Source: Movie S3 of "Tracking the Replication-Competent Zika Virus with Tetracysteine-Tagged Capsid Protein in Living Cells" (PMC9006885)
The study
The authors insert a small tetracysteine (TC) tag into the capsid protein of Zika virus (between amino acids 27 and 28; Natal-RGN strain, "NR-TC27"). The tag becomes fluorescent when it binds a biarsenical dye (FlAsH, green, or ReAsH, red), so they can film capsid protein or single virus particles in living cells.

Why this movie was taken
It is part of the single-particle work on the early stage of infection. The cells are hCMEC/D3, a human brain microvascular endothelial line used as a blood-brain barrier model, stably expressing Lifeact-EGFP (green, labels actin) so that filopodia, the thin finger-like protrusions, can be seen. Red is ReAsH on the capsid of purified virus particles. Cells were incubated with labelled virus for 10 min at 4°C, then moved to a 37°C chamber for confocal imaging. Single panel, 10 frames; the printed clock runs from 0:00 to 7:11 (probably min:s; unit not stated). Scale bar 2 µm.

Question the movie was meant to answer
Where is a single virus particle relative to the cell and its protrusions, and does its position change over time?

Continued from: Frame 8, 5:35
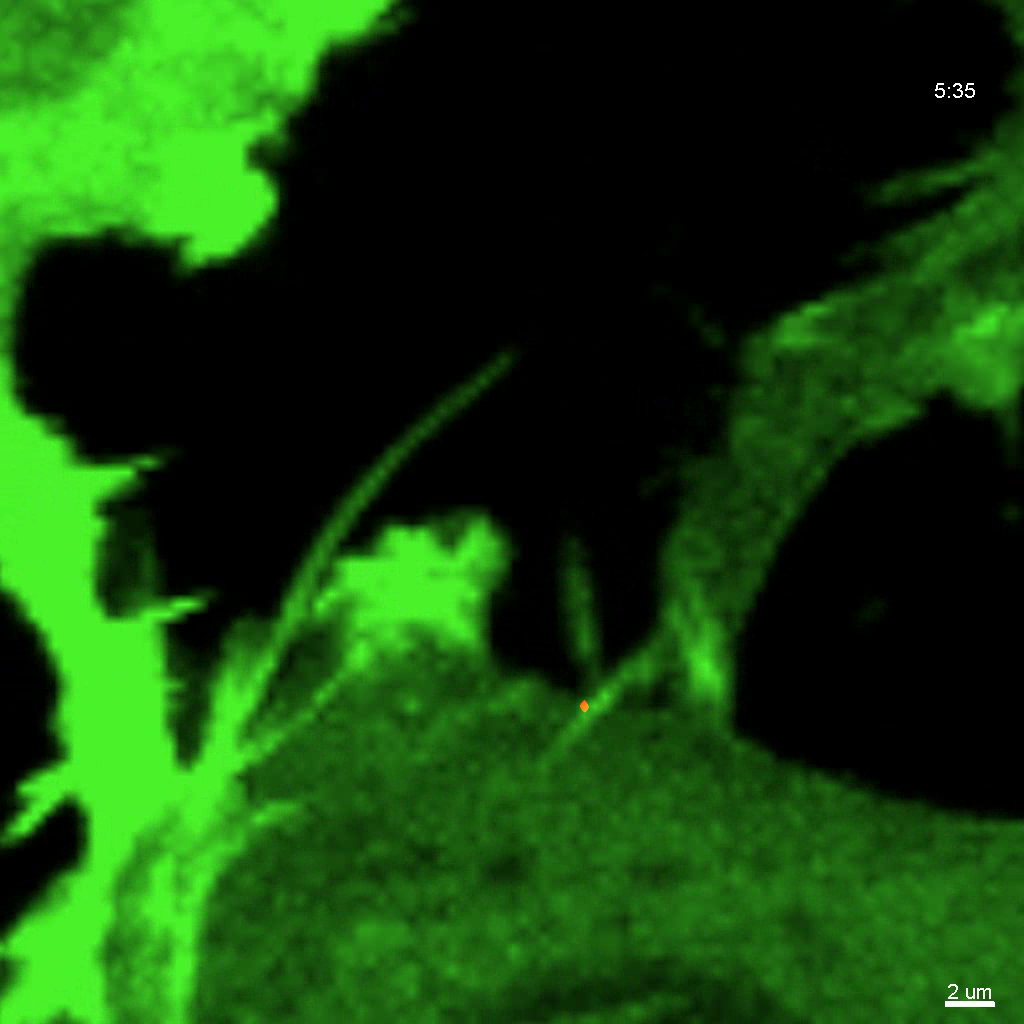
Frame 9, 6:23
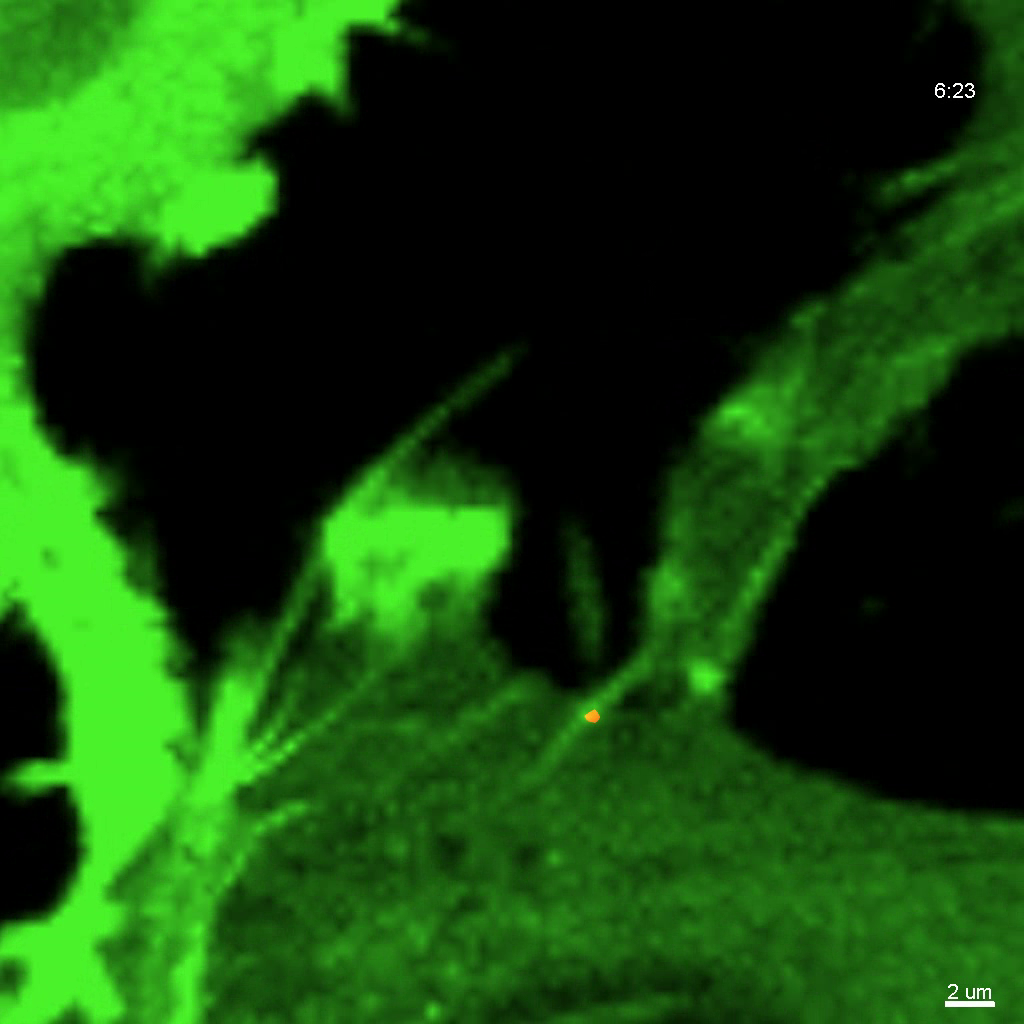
The virus particle remains held at the dimmer cell's edge, and its small movements now look like local confinement rather than transport. The ReAsH-capsid spot shifted about 0.5 µm, this time inward, roughly cancelling the last backward step. The Lifeact strand also shifted slightly and again passes through the spot, so moving cortex could be carrying the particle; this partly revives the coupling I had doubted, although chance overlap remains possible. The spot looks larger, but focus could explain that, and uptake is still not shown. The protrusion's tip reaches about 0.5-1 µm farther while its base has faded until a dark gap nearly separates it from the margin. Actin turnover could do this, as could the protrusion tilting out of the focal plane; the particle does not follow it outward.

The neighbour's actin-rich mass has reorganised into a flat-fronted block with a thin, dimmer sheet extending about 2 µm ahead, probably renewed protrusion. The long filopodium now kinks where it meets this mass while its tip barely moves, suggesting that the mass is pushing on a tethered or stiff bundle.

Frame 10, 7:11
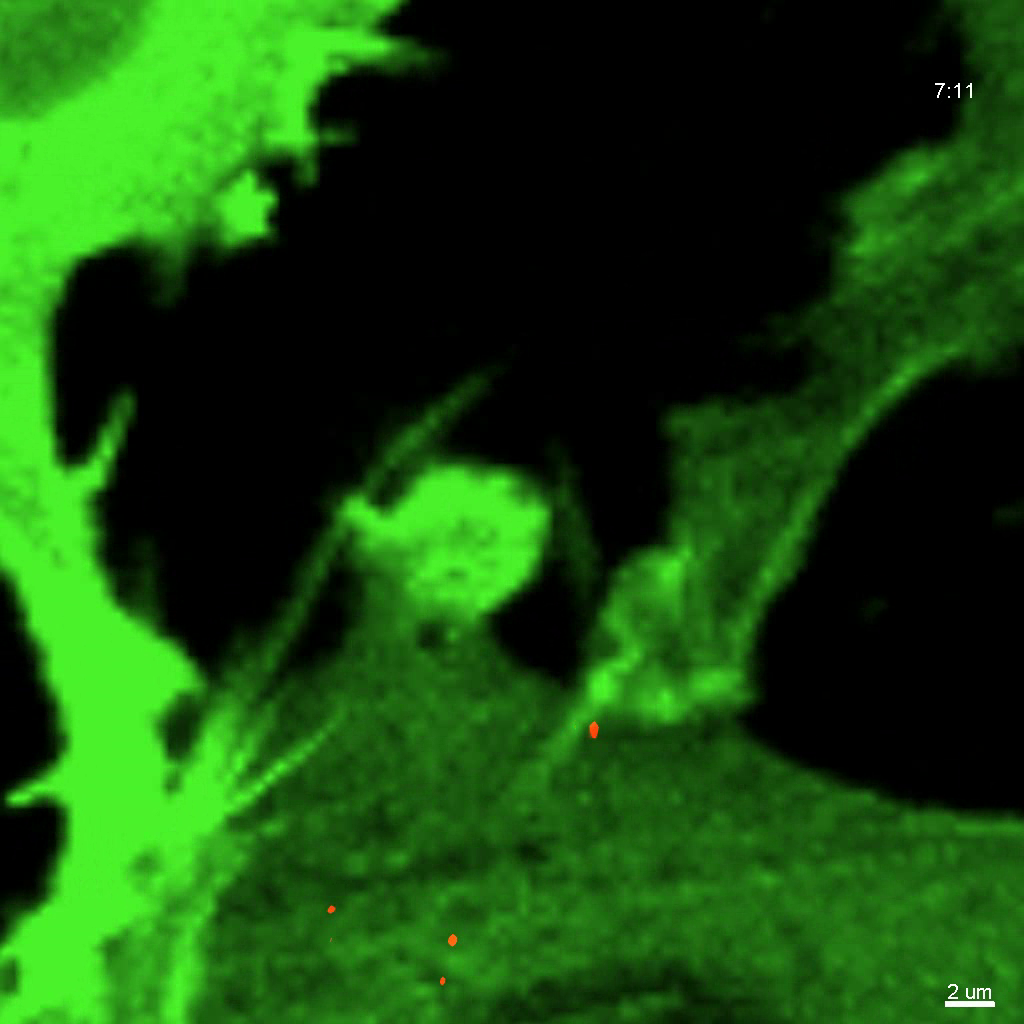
The virus particle ends the movie about 2 µm inside the dimmer cell's outline, its deepest position, while that cell's actin reorganises around it. The ReAsH-capsid spot moved about 0.5 µm inward, the second such step in a row, so slow inward drift of roughly 11 nm/s is now as plausible as pure confinement. Part of the gain in depth comes from the cell itself, because the arm's base has spread about 2 µm into the gap as a folded, Lifeact-rich ruffle about 1 µm from the particle. The spot now lies just beside the Lifeact strand, so it is not firmly tied to that bundle. Ruffles can engulf surface virus, but similar remodelling occurs far from it, so neither a viral trigger nor uptake is shown.

The protrusion has not simply regrown: its visible stretch, still about 6.5 µm long, now lies some 2.5 µm farther out at both ends, with its base lost beside the ruffle. It may have been displaced or tilted, and it outlasts its cargo.

Three smaller ReAsH spots appear about 10 µm or more away, within the dimmer cell's outline; a tiny, faint one also showed there briefly at 4:47. The original spot persists, so these are probably other particles entering focus, or background, rather than its products.

The neighbour's actin mass has rounded up, joined to the kinked filopodium by a short neck, and the filopodium's tip has drawn back by about 1 µm. Overall, fast delivery along a protrusion gave way to slow, irregular movement inside the cell edge.

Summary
Virus bound to a filopodium can be carried to the cell body, in other systems by receptors coupled to rearward-moving actin [PMC2518865]. At 0:00, the ReAsH-capsid particle lay beyond the visible tip of the dimmer endothelial cell's protrusion, roughly 5 µm from its margin. It travelled about 9 µm inward by 2:24, at 60-70 nm/s, reaching the protrusion's base. That speed and steady inward progress suggest actin-coupled transport, but it exceeds the roughly 2 µm/min (about 37 nm/s) averaged by papillomavirus surfing, and the margin also withdrew by several micrometres, so part of the travel was probably membrane retraction.

From 2:24 to 3:59, the particle slowed as it crossed just inside the cell outline, partly with the retreating margin. From 4:47 to 7:11 it moved only about 0.5 µm per interval, one step backward and then two inward, ending at its deepest position. Around it, Lifeact reported a changing actin strand and, by 7:11, a ruffle at the arm's base that covered more of the gap. The protrusion persisted, but its visible stretch ended farther out, and a neighbouring actin-rich mass spread, folded and rounded up. Uptake was not shown.

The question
The movie answers this partly. Position clearly changes: the particle starts beyond the visible protrusion (0:00), lies on its lower part (1:36), reaches its base (2:24), and stays inside the dimmer cell's outline (3:59-7:11), within about 1 µm of the margin until a final depth of about 2 µm. Net displacement is about 12.5 µm, but the margin recedes by roughly 6 µm, so the gain relative to the cell is about half that.

The initial tether is invisible, and 48 s sampling cannot follow the path between frames. Without depth or a membrane or endosome marker, "inside the outline" could mean on the surface, in a pit or in a vesicle. The spot cannot prove a single virion.

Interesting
1. The protrusion may be partly a retraction fibre. By 3:59 it occupies ground covered by lamella at 0:00, and by 7:11 its visible stretch has shifted outward at about the same length, its base lost beside the ruffle. Retraction fibres also carry papillomavirus [PMC2518865], so adhesive remnants could collect virus. Moderately sure of the first part; test with faster imaging, z-stacks, integrin and myosin-X markers, and speckle-labelled actin.

2. The particle's slowdown at the edge could mark receptor confinement or endocytic-site capture; dengue virus loses mobility when it joins a clathrin-coated pit [PMC2592694]. The adjacent strand and ruffle might contribute, and the late inward steps could be renewed drift. The slowdown is clear; its cause is not. Test with clathrin and Rab5 markers, surface-virus quenching or removal, and actin or myosin II inhibitors, including particle-free edges as controls for ruffling.

3. The neighbour's actin mass rounds up beside a kinked filopodium while dimmer-cell signal extends along its base. This could be a folding ruffle mechanically engaging another cell; even its ownership is uncertain at 7:11. Low confidence; test with differently labelled cells, z-stacks and VE-cadherin imaging, with and without virus.

